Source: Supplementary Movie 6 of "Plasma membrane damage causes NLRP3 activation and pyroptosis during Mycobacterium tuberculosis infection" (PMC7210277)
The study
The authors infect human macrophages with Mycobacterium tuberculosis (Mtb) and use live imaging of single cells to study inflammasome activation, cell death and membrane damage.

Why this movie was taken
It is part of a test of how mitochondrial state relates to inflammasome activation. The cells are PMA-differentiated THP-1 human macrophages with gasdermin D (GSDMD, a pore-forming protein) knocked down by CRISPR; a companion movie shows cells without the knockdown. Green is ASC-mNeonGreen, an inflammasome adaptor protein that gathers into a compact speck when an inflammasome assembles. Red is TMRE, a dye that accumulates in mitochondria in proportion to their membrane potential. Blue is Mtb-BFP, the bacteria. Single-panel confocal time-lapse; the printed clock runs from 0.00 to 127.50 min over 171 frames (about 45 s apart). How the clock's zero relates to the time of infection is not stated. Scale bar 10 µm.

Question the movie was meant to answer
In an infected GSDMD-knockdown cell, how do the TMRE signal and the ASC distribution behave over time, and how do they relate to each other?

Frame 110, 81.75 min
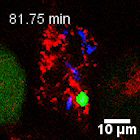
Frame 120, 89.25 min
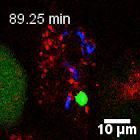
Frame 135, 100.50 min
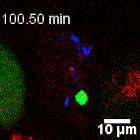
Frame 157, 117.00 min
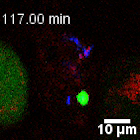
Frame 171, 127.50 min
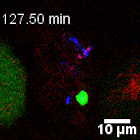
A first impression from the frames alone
TMRE appears on some bacteria only after the host mitochondria have collapsed. Seen: after host TMRE is nearly gone at 99 min, a spot lights up on the branched clump between 101.25 and 103.50 min. An adjacent spot brightens steadily to the end. The smallest clump stays TMRE-free, so BFP bleed-through is unlikely. Known: live mycobacteria maintain a membrane potential and can take up cationic dyes. Inference: individual Mtb may capture dye released by dying mitochondria or newly gain access to it when host membranes fail, reporting which bacteria are energised in a dead host. Dye binding to debris or damaged bacteria is the alternative. The difference between clumps is itself interesting.

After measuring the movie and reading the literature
Mitochondrial dye appears on one bacterial clump late
In one dying macrophage, minutes after its mitochondria lost their charge-sensing dye, red dye signal appeared and kept building up in a bacillus-sized streak on one of four groups of tuberculosis bacteria and in a dot beside it, but nothing here shows whether those bacteria were alive and charged or merely binding dye.

What is missing comes first: whether the dye marks charged, living bacteria needs an uncoupler, killed bacteria and z-stacks, and none exists here. The only other infected TMRE movie does not clearly repeat the event.

TMRE is a positively charged dye that collects where a membrane is charged, normally in mitochondria. In this gasdermin D-knockdown macrophage the last mitochondrial signal goes at 97.5-99 min. Minutes later, one of the four bacterial groups still visible, the branched clump, gains a diagonal red streak of about 2.4 x 0.8 µm, the size of one bacillus. It rises from 31 to 121 grey levels while blue in the same boxes stays flat, and a dot beside it rises from 31 to 172. Elsewhere in the cell smoothed red rises by no more than 24. The other three groups fade or do not clearly change. So the observation is real, but it is one clump in one cell.

It is not blue leaking into red: bright blue clumps here and in Movie 5 stay dark in red. Speck size and the clump's edges are steady while red climbs, and no channel offset is evident.

Several measurements cut against a simple reading. The streak's brightest part lies in a gap between two blue arms, where blue fell from 112 to 47. The middle clump had a red spot before collapse that later faded. Across the blue-positive pixels of the branched clump, red is unrelated to blue (rho 0.04), so weak blue as a sign of damage does not predict red either. In Movie 5 one bacterium gains only a weak excess (about 15 against 6 around it), while two blue-negative dots brighten more. An uninfected dying cell in Movie 7 shows no such dots, but for only about 3 min.

The dye was added to the medium, so it need not come from mitochondria. A charged bacterium open to a living cell's cytosol should already have been labelled (Nernst reasoning), so earlier darkness implies a barrier or a changed bacterium (inference). I put binding to damaged bacteria or debris at about 40%, new access with potential-driven uptake at 35% and a host remnant at 20%. They cannot be separated here.

The paper uses TMRE as a whole-cell host readout to about 19 min after the speck. The nearest paper opened, PMC13556226, loads Mtb with another potential dye in broth. What remains new is only the timing and place of this signal.

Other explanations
(1) Dye binding to damaged bacteria, lipid, nucleic acid or debris, about 40%. For: notch BFP falls 112 to 47 as red rises; B has weak BFP; the bright small clump is dark; BFP-negative dots brighten in Movie 5. Against: across BFP-positive pixels of the branched clump red is unrelated to BFP (rho 0.04, n=109); the lower half of A lies on bright, stable BFP; the middle clump's BFP fell strongly yet its red faded.
(2) Host remnant (mitochondrion, phagosome membrane) in the clump's notch, about 20%. For: peak red in the BFP gap. Against: a depolarising remnant should fade, but A and B rise for 25 min.
(3) Focus or movement, about 5%. For: the clump moves 2-4 px at frames 127-136 and the middle clump dims. Against: stable position, speck and BFP edges while red rises; no z-stack.
(4) Bleed-through or codec mixing, below 1% for the signal; 2x2 chroma blocks limit localisation to about 0.8 µm.
Potential-driven and binding readings are not separable with these data.

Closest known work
Nearest opened: PMC13556226 (passages): Mtb H37Rv in broth loads the cationic dye DiOC2(3) according to membrane potential, CCCP as depolarised control. Same: potential-sensitive dye in Mtb. Differs: bulk culture, no host cell, no TMRE, no time course after host death. Left as new: only the timing and place of the dye signal on one intracellular clump after host mitochondrial collapse, not its cause.
PMC7210277 (source, opened in passages): same movie, host readout only.
PMC5350509 (opened, no match for TMRE, TMRM or membrane potential): Mtb replicates in necrotic macrophages, by its title and abstract.
PMC5319838 (opened, passages): accelerated Mtb growth after macrophage death, by its abstract; no match for TMRE, TMRM or membrane potential.
PMC5073074 (opened, passages): live dyes on Orientia; no match for rhodamine, TMR or membrane potential.
Ten title/abstract searches found no report of the same event.

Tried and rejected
First-pass clump tracking before about frame 120 was unreliable (correlation about 0.5); replaced by a running template (0.89-0.99). Bleed-through, repeated frames, gross refocusing and channel offset were tested and do not explain the rise. 'Red favours weak BFP' was my own first reading; within the branched clump it fails (rho 0.04) and is kept only as a description of the notch and spot B. 'All bacteria dark before collapse' was rejected because of the middle clump. A clear repeat in Movie 5 was looked for and not found. The hinge onset for A (98.0 min) is not used because the rise is step-like. Movie 7's clean background is a weak negative, about 3 min long.

